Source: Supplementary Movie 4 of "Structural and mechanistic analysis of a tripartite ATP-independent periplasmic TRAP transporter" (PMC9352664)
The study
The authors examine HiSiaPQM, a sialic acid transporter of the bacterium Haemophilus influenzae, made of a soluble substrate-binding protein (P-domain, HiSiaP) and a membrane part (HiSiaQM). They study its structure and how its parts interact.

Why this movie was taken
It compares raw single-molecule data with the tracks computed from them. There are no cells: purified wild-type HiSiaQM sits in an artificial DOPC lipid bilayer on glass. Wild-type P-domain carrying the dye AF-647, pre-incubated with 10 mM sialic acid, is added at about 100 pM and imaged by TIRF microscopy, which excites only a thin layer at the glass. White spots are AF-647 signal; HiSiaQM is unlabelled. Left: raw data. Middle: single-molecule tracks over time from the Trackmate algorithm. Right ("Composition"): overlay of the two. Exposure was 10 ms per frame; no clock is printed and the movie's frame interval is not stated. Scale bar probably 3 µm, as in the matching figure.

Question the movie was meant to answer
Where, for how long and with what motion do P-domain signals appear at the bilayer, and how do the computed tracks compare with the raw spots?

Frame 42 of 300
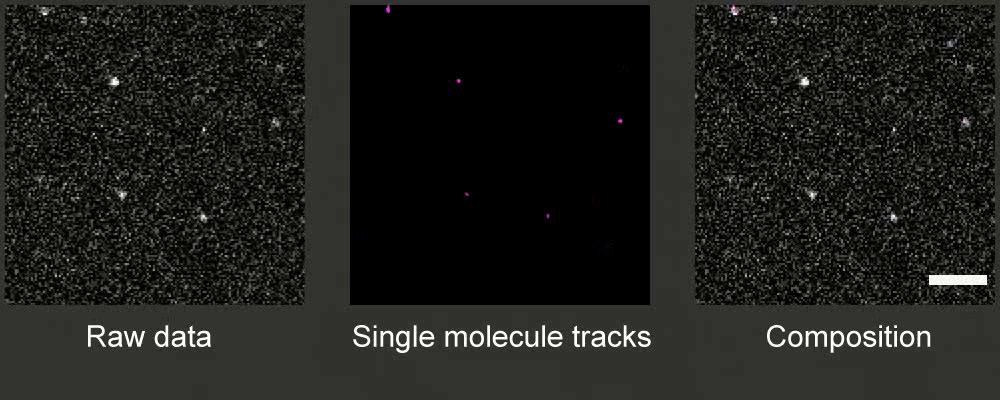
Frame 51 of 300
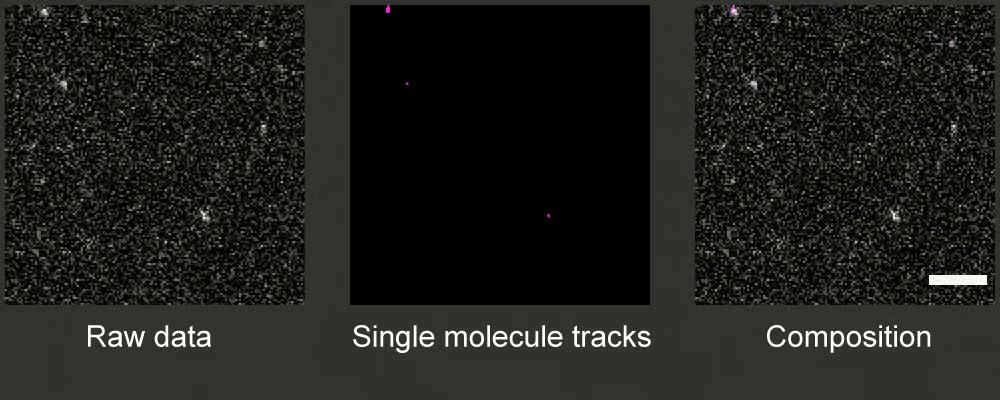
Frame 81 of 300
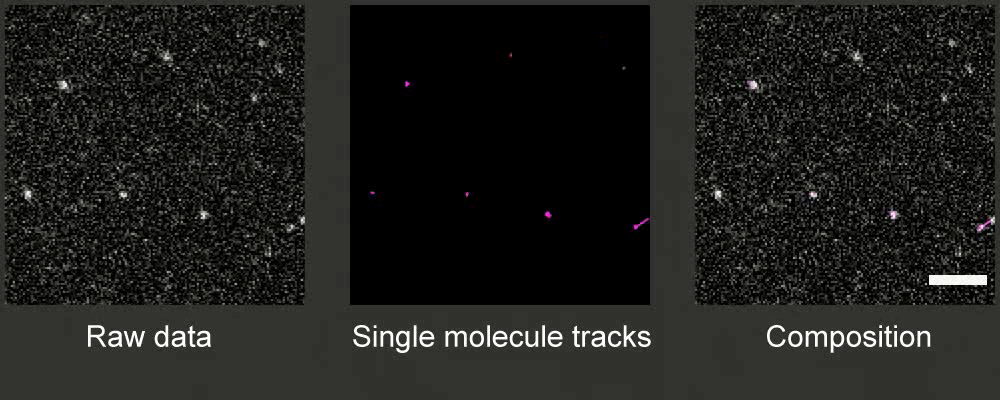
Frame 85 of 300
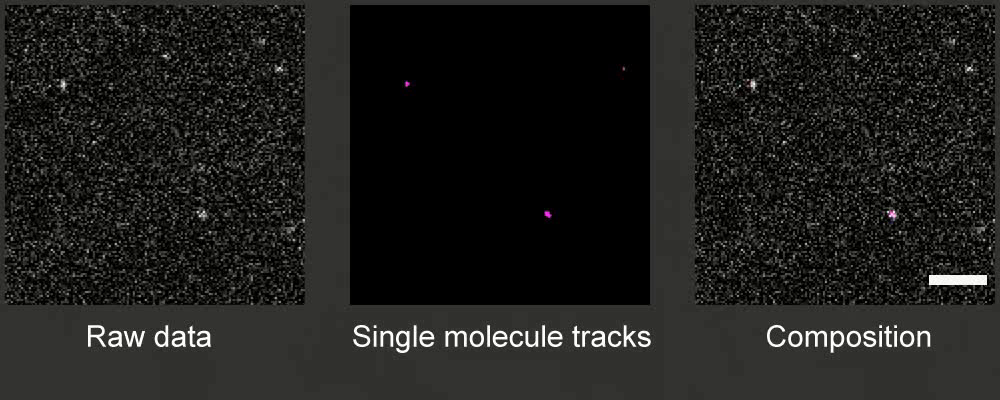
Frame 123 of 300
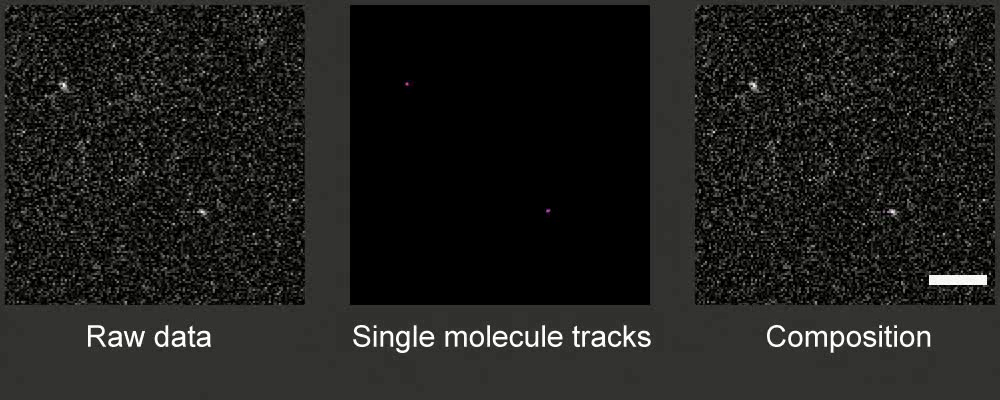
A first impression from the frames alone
One spot on the bilayer takes P-domain signal at least four times, with long silent gaps. Seen: AF-647 signal is held here at about frames 41-45 and 75-82. The contact sheets add two visits missing from the notes: a dim spot at 120 and another at 291. By eye all four lie within roughly 0.1 µm. The silent gaps are about 30, 40 and up to 170 frames. Known: landings on a bare fluid bilayer should be scattered, and AF-647 can have long dark states. Inference: a fixed docking place recaptures P-domain. A long-held HiSiaQM or small HiSiaQM cluster would do this, and so would a sticky bilayer defect. One dye surviving all the gaps is less likely but possible. The spot does not drift, so the capturing object is immobile over most of the recording.

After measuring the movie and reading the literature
One bilayer spot lights up repeatedly
A single fixed point on an artificial membrane lit up with labelled sialic-acid-binding protein twice clearly and twice faintly within 300 frames, but the movie cannot say whether new proteins landed there or one dye switched off and on.

What cannot be settled comes first. These files lack labelled HiSiaQM in the same field, an unlabelled chase, and a dark-state measurement of the dye, and the bilayer without HiSiaQM gives only one steady visit. The cause of the repeated signal is therefore untested.

The repeated signal itself is real. The movie shows dye-labelled sialic-acid-binding P-domain appearing on a bilayer that holds unlabelled HiSiaQM. One point lights up at frames 40-45, 73-82, 120 and 291-292 and is otherwise quiet. Two of these four visits are strong and coincide to about 20 nm. The other two are faint, about 77 and 31 nm from visit 2, against single-frame scatter of 35-46 nm. Two faint events where 0.018 are expected is unlikely to be chance, about 0.01 after allowing for other sites. The peaks recur in two other encodings of the same recording, and there is no common drift. Trackmate counts the strong visits as two tracks and misses the faint ones.

The point is not unusual. After gaps over 20 frames, 5 of 38 wild-type sites are reused, 6 of 41 without sialic acid, 8 of 76 with D304A and 11 of 63 with D521A, but 0 of 8 with the blocking nanobody. Each condition is one recording.

Three causes remain. A held P-domain whose dye goes dark and returns (45%) fits the similar brightness, the loss of D304A reuse beyond 80 frames, and my estimate that a lone transporter at 100 pM is hit too rarely. Recapture by a patch of HiSiaQM (30%) fits wild-type reuse at long lags, though on seven pairs, and another site that returns brighter and displaced. Movie 1's patchiness alone would raise coincidences only about twofold. A sticky defect (20%) fits reuse in weak-binding R484E and S356Y. Evidence against dark-state return includes D521A reuse at 80-150 frames (9/771) and unmatched brightness in R484E. Visits per site across sparse panels is inconclusive: 1.25 pooled against 1.24, but four of seven panels show no reuse.

The paper reports defined points and, in review, immobile QM. Its figures collapse time, and the authors called repeats at one QM unlikely without measuring them. With two-frame gap closing and one track per interaction, a flickering or reused site is counted more than once, as happened here for two tracks. That is a modest counting caveat, not a demonstrated mechanism.

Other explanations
1. Recapture of different P-domains by an immobile patch of several HiSiaQM (about 30%). For: authors report QM almost completely immobile; Movie 1 QM looks patchy; wt reuse persists at long lags (few pairs); another wt site returns about twice as bright (Z 11 to about 20) and shifts by over 100 nm. Against: Movie 1 patchiness predicts only 2.2-fold enrichment, against 17-76-fold seen; so only rare, very active patches would do.
2. Sticky bilayer or glass defect (about 20%). For: weak-binding mutants R484E and S356Y still show reused sites (2 of 8, 2 of 5). Against: VHH-blocked 0 of 8 at gap 20; but the no-QM panel has only 1 steady visit, so this rival is not excluded.
3. Chance, noise or codec (about 5%, mainly for the faint visits). Against: position match, same peaks in three encodings, no drift.

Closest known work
Nearest opened: PMC9352664 (source). Same recording; immobile spots reported; repeats at one QM called unlikely. New here is only the count and position match at one site and the reuse counts across panels, not a cause.
PMC10774421 (opened, keyword passages): same group and assay with locked HiSiaP/HiSiaQM, interactions per second; no revisit analysis in passages returned.
PMC5698293 (opened, keyword passages): BtuCD-F single molecules in liposomes; different system, no site-reuse analysis in passages returned.
PMC6538533 (opened, passages): says Alexa-647 is reported to blink without oxygen scavenger; its own measurements use thiol buffer, unlike here.
PMC9971032 (opened, keyword search): no TIRF or single-molecule match.
PMC7536177, PMC11192074 (abstract openings only): blinking over seconds of other fluorophores; freestanding bilayer tracking.

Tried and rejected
Duplicate frames: none. Stage drift: two long-lived sites shifted alike late, a third did not, so shifts are local. Codec fault: same peaks in three encodings. Extra visits at 160, 166, 175: off-centre or weak. Random-point null of a check: dominated by long-lived spots, replaced. The 81-versus-1.3 pair excess: inflated by detection flicker, not used as evidence for recapture. My first claim that visits per site does not fall in sparse panels: withdrawn as a support, because 4 of 7 show no reuse. No-QM as proof of specificity: 1 visit, not testable. Linking splits or overlaps visits at the two longest-lived sites, so wt reuse counts are approximate; the nominated site is unaffected.

